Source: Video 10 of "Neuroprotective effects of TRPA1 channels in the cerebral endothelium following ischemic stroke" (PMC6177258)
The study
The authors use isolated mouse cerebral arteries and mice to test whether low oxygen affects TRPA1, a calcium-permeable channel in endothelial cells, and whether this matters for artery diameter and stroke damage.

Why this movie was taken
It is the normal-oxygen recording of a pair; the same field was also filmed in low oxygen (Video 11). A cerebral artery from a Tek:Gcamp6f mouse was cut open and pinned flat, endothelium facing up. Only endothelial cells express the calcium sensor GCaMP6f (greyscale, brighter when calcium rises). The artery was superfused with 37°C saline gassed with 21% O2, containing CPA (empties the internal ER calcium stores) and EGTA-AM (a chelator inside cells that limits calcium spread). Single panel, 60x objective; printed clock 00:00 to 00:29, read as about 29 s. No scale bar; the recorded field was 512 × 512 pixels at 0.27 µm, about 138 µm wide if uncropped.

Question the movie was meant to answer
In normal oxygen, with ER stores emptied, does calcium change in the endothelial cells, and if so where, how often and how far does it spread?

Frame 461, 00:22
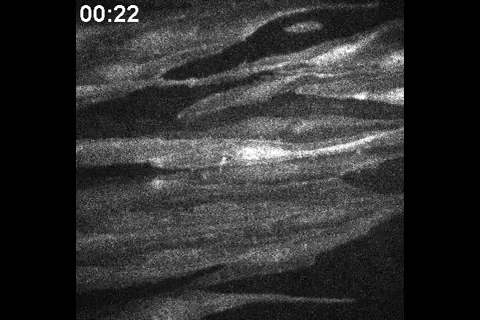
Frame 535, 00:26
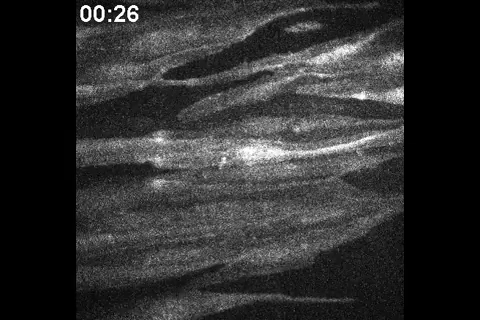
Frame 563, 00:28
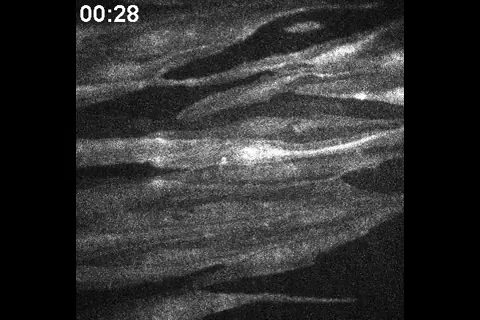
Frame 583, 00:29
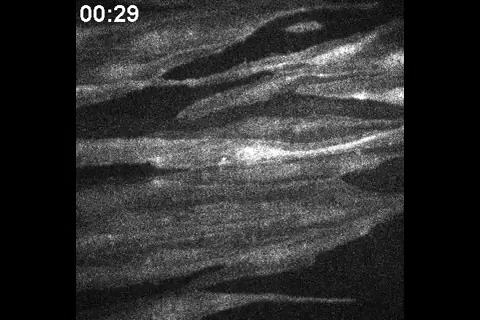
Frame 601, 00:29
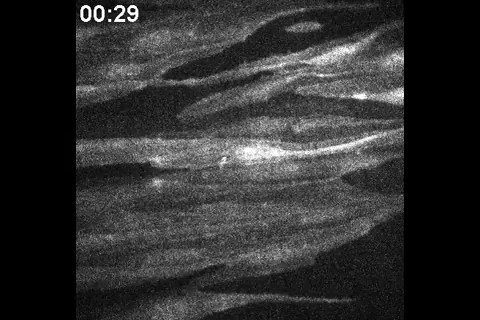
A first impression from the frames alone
Three active or bright sites line up across the cells, perpendicular to their long axis. Seen in the frames: the large late event on the upper margin, the repeatedly flashing site on the lower margin, and the waxing and waning patch in the next cell lie on nearly one transverse line, roughly 10 µm apart by the stated pixel size. From about clock 26 to 28 all three are bright together. The notes treat them as unrelated. Established: smooth muscle cells run around the vessel, across the endothelial axis, and endothelial projections pass through holes in the elastic lamina. Inference: the line could mark a row of projections above one muscle cell, a lamina fold or pinning ridge, or a local signal shared by neighbours. Three points can align by chance, and earlier measurement found the lower patch almost steady while the upper margin faded, so synchrony is weaker than alignment.

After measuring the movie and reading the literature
Three calcium spots align, probably by chance
In one of four movies, three bright calcium spots in adjoining artery-lining cells lie on one crosswise line about 10 µm apart, but they do not rise and fall together, two of the three are missing from the partner movie of the same field, and shuffling spot positions gives an equally neat row in roughly one field in five.

The first reader noticed three spots lying on one transverse line across adjoining endothelial cells, bright together late in Video 10. Two things count against it: the spots are not synchronous (0 of 3 pairs), and the triad is in 1 of 4 movies. The decisive test, imaging lamina and smooth muscle beneath this field, cannot be run.

The line itself is there. The upper event, lower-margin spot and lower patch lie within 0.8 µm of a straight line, 9.9 and 9.8 µm apart, almost perpendicular to the cells; drift is at most 0.3 px.

The three are different kinds of signal. The upper site is silent for about 25 s, then fires once: fluorescence doubles, for about 2 s, over about 18 µm². The other two are bright from the first frame and change slowly. The lower-margin spot began rising near frame 340 and stayed up; the patch was brightest near frame 121. Detrended correlations are 0.04-0.25, all p at least 0.15. The strongest flashing on the lower margin is 5-7 µm off the line.

Video 11 shows the same field in low oxygen. One of three spots is active; the upper site is silent and the patch has gone. A fixed fold should have persisted, though refocusing cannot be excluded.

How unusual is the row? With the three spots placed among bright spots and strong events, sliding sites along the cells gives a triad this straight, even and upright in 16-20% of shuffled fields. At one setting Video 10 holds two triads against 0.31 expected (p 0.052), but the second recounts the patch rim. Videos 11, 5 and 6 hold none; pooled p is 0.29. Pairs were in excess in Video 10 at one tolerance (p 0.025), not with a wider tolerance, a stricter detector or correction for line angle. Power is good for coarse full order and poor for 5 µm or partial order.

The upper event begins at the border with the cell above, spreads into the central cell over about a second, and fades before the patch, so it does not visibly link the sites.

The paper counts sparklets and sites; I found no alignment test in the passages or the eleven figures opened. The nearest opened work tests calcium sites against lamina holes, not rows.

Conclusion: alignment seen once; synchrony not confirmed; muscle-row, fold and shared-signal readings untested or unsupported. Chance is the best explanation, about 75%.

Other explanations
A. Projections in a row over one smooth muscle cell, about 12%. For: the source cites TRPA1 as concentrated in such projections; muscle strips cross the endothelium obliquely to transversely in Fig 1-supp 2; the p 0.05 triad count in Video 10. Against: no excess in 3 of 3 other movies, none after angle search in 4 of 4, 1 of 3 spots active in Video 11. Untested: no muscle or lamina label in this field.

B. Lamina fold or pinning ridge, about 8%. For: brightness relative to flanking columns is raised at the three spots (about 1.2, 1.55, 2.0). Against: about 1.05 between spots and 0.9-1.0 beyond, so no continuous band; P is gone in Video 11. A focus change between the movies is not ruled out.

C. Signal shared between neighbours, about 5%. For: faint rises along the P cell (6-17%) and in the dim cell above overlap U. Against: their half-rise is at frames 505-525, before or with U; P also rose at frames 440-470; the U signal is small by L and absent between L and P.

D. Drift or haze from U creating L and P: excluded as the source, since both were bright from frame 1. Haze may add to the weak halo of U.

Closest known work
PMC6791503 (opened, passages), nearest: in rat mesenteric artery, local endothelial calcium events start nearer internal elastic lamina holes than randomised sites do (2.7 v 5.0 µm, WKY). Same: fixed local sites tested against randomised positions. Differs: IP3 signals, lamina imaged, other bed and species; no test of transverse rows in the passages read. What would be left as new is only the transverse row, and that is not supported here.

PMC8151290 (opened, passages): review; TRPA1 and its effectors enriched in myoendothelial projections of cerebral arteries. No alignment in the passages read.

PMC3554626 (opened, passages): lamina holes and endothelial projections in skeletal muscle arteries; no calcium map in the passages read.

PMC4836367 (not opened, listing only): clusters of acetylcholine-responsive cells; cell scale.

PMC6177258 (source, opened).

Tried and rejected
Drift, duplicate frames, whole-field brightness: do not explain the spots. Pair and triad clustering, two detectors, several tolerances, four movies. Lattice periodicity, p 0.11, 0.65, 0.36, 0.58; power with planted order. Tilted rows, max-stat p 0.41, 0.64, 0.24, 0.63. Direct test of a triad this tight, with U, L, P forced in. Circular-shift correlation. Spread of U. Whether the flashing part of L is on the line: mostly not. Structural band: none seen.
Withdrawn from my first draft: "30-52% of randomised fields" as the chance of this triad; the counted triad was not the real one.
Cannot be run: lamina or smooth muscle imaging of this field. Not done: source-data spreadsheets, not available here.

